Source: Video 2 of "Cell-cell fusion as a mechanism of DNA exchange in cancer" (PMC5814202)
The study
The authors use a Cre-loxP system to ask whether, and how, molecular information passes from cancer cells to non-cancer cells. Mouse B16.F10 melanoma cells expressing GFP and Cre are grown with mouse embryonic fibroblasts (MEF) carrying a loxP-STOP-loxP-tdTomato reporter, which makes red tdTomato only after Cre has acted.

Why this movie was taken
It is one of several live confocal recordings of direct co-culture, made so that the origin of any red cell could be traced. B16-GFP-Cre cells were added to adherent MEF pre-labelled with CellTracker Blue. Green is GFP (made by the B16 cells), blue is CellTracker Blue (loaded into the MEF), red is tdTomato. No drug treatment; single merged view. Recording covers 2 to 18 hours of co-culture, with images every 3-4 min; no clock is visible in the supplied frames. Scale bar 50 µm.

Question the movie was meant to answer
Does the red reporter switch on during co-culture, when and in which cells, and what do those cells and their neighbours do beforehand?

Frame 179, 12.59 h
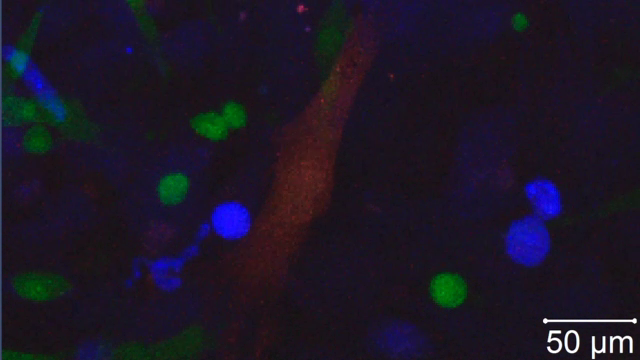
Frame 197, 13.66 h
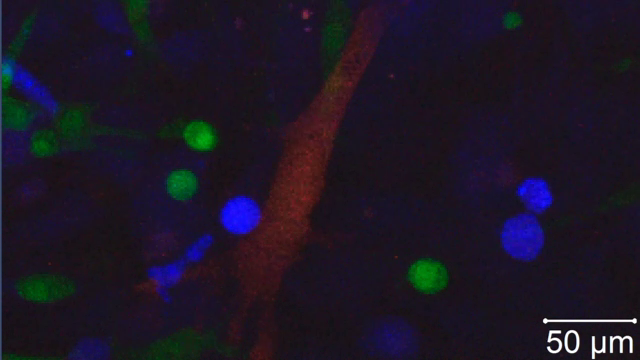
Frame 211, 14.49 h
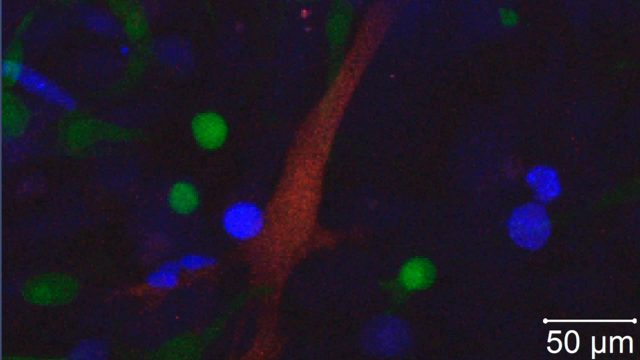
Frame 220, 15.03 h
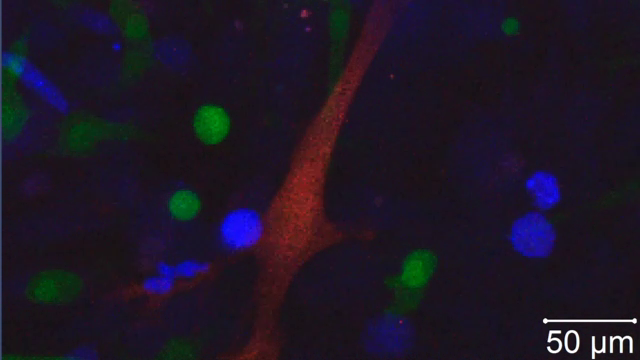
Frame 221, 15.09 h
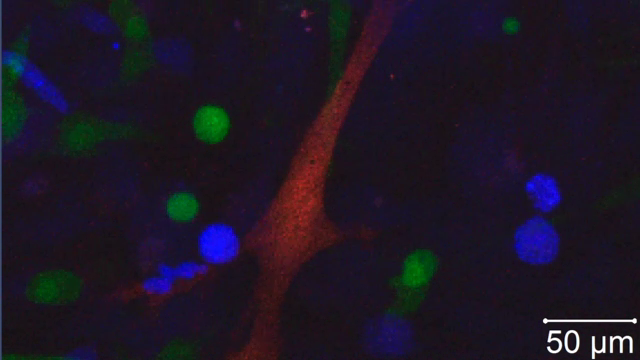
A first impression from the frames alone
Two melanoma daughters become one smooth, large round body and do not visibly separate again. Seen: an anaphase-like waist and two round bodies at about 12.5 h are replaced by one rounded outline by 12.94 h, smooth by 14.5 h and still single at 18 h; it looks larger than the other round melanoma cell nearby. Earlier notes explained this as stacking in depth. Inference: cleavage regression, or re-fusion of daughters through a persistent midbody, would give one binucleate cell and fits the smooth outline over about five hours. It is interesting beside a suspected fusion event.

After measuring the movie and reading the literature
Dividing melanoma cell ends as one round body
In one of five divisions followed, a mouse melanoma cell pinched almost in two, its halves appeared to slide over one another instead of parting, and about two hours later one smooth ball the size of the mother was seen; a failed division is the likeliest reading, but no nuclear or membrane marker was there to prove it.

The event is real, but it is one cell: one of five divisions followed, the other four giving two bodies. The tests that would decide what it is, DNA and membrane markers or z-planes, cannot be run on this movie.

What is seen. A melanoma cell beside the red fibroblast rounds up, elongates at frame 177 and is two touching discs at frame 178, about 12.5 h. The neck is 13 px wide and the discs are nearly equal. Within four frames the pair shortens and the notch disappears. The body then stays single to the end, smooth and nearly circular from about 14.5-15 h.

The first reader's account needs one correction. Between frames 180 and about 192 the central zone brightens while a dimmer lobe remains at one side and the area shrinks. That fits halves overlapping in depth, so the earlier notes on stacking were right for this stage. A flat tail then appears and retracts, and the body enlarges again.

What is inferred. Two rigid daughters of 25-27 px diameter cannot project a disc with a 35-36 px minor axis, round and without notches for three hours. A single remaining daughter would have to triple in volume. The final body matches the mother in area and carries 1.1-1.2 times her GFP. One shared cell is therefore likelier than two.

Two nuclei are less certain. The bright interior is elongated (median aspect 1.65), but the small neighbour reaches 1.59 against this body's minimum of 1.43. Two separate peaks appear in 7 of 24 samples of the same cell, all in frames 240-254, and not in the last six. Another round cell is just as large, so size is no proof. A tightly pressed pair or one sister inside the other remains possible.

The paper neither describes nor plots this event in the passages, Figures 3 and 4 and supplement text examined. The biology is familiar. The nearest paper opened shows spheroid sister cells moving, the axis rotating and one round cell resulting. Late furrow regression is documented in hepatocyte organoids, and spontaneous fusion and failed cytokinesis in human cancer lines. Only the cell type and setting are left as new.

Best reading: failed cytokinesis, about 60%. Its cause is untested. Whether the furrow regressed early, hidden by overlap, or the halves rejoined later cannot be decided. Nothing connects it to the reporter-positive fibroblast.

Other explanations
1. Two whole daughters stacked or tightly pressed. Likelihood 22%. For: a real overlap phase at frames 180-192; GFP in the section dips and recovers. Against, for a loose stack: the late minor axis is too large and the outline is circular for 3 h. A compact doublet of two flattened halves could still make a near-sphere; no seam or notch is resolved, but without a membrane marker a seam could be missed.
2. Cell-in-cell (entosis) between sisters. Likelihood 8%. For: an eccentric bright disc inside a dimmer body at 184-197; mitosis-linked entosis is reported in an abstract. Against: no dark vacuole ring seen, and the late zone is elongated rather than a small round inner body.
3. One daughter left the plane. Likelihood 5%. For: the neighbouring division's daughters did vanish by frames 164-166. Against: the remaining body would have to grow from about 8.6k to about 25k px3 in 2.5 h (spherical estimate).
4. One cell with a single lobed nucleus after failed division. Likelihood 5%. For: two peaks in only 7 of 24 samples; nuclear shape is read from soluble GFP. Against: a clear two-disc stage at 178.
Artefacts: no splice or focus jump in frame differences, background steady at 19, neighbour GFP 65-71; saturated pixels under 0.4%.
Phototoxicity, detachment or poor health as a cause is untested.

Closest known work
Nearest opened: PMC5438690 (passages). In tumour spheroids the two anaphase daughters move, the division axis rotates and 'a unique round cell' results within about 64 min, giving binucleate cells; binucleate cells are also present, at a lower share, in 2D culture. Same: sequence and rounded end state. Differs: mouse mammary tumour, HEK293 and HeLa, not B16 with fibroblasts. Left as new: only the cell type and setting, in one cell.
PMC11090133 (opened, passages): human hepatocyte organoids start the furrow normally, then regress it late; 5-8% of M phases give a binucleate cell.
PMC6721694 (opened, passages): human cancer cell pairs fuse spontaneously at 0.2-0.4%, more after heat, taking 47-124 min; also cytokinesis failure. Resembles the delayed-fusion version.
PMC4910772 (opened, passages): fibres block cytokinesis and give binucleate cells; virtually none in untreated controls.
PMC5505699 (not opened, abstract only): mitosis can drive entosis, the cell-in-cell rival.

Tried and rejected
- Size against the small round neighbour as proof of doubling: rejected, because another round cell (R) is equally large.
- GFP growth as proof of fusion: rejected, because the sum dips then recovers as material moves through the section.
- Plain loose stacking for the whole 5 h: rejected on minor axis and circularity. Accepted for about frames 180-192.
- Two-peak test as proof of two nuclei: failed as proof, negative in 17 of 24 and in the last six samples. Bright-zone aspect, added afterwards, is supportive but overlaps the small neighbour's range.
- A repeat in other movies: not found.

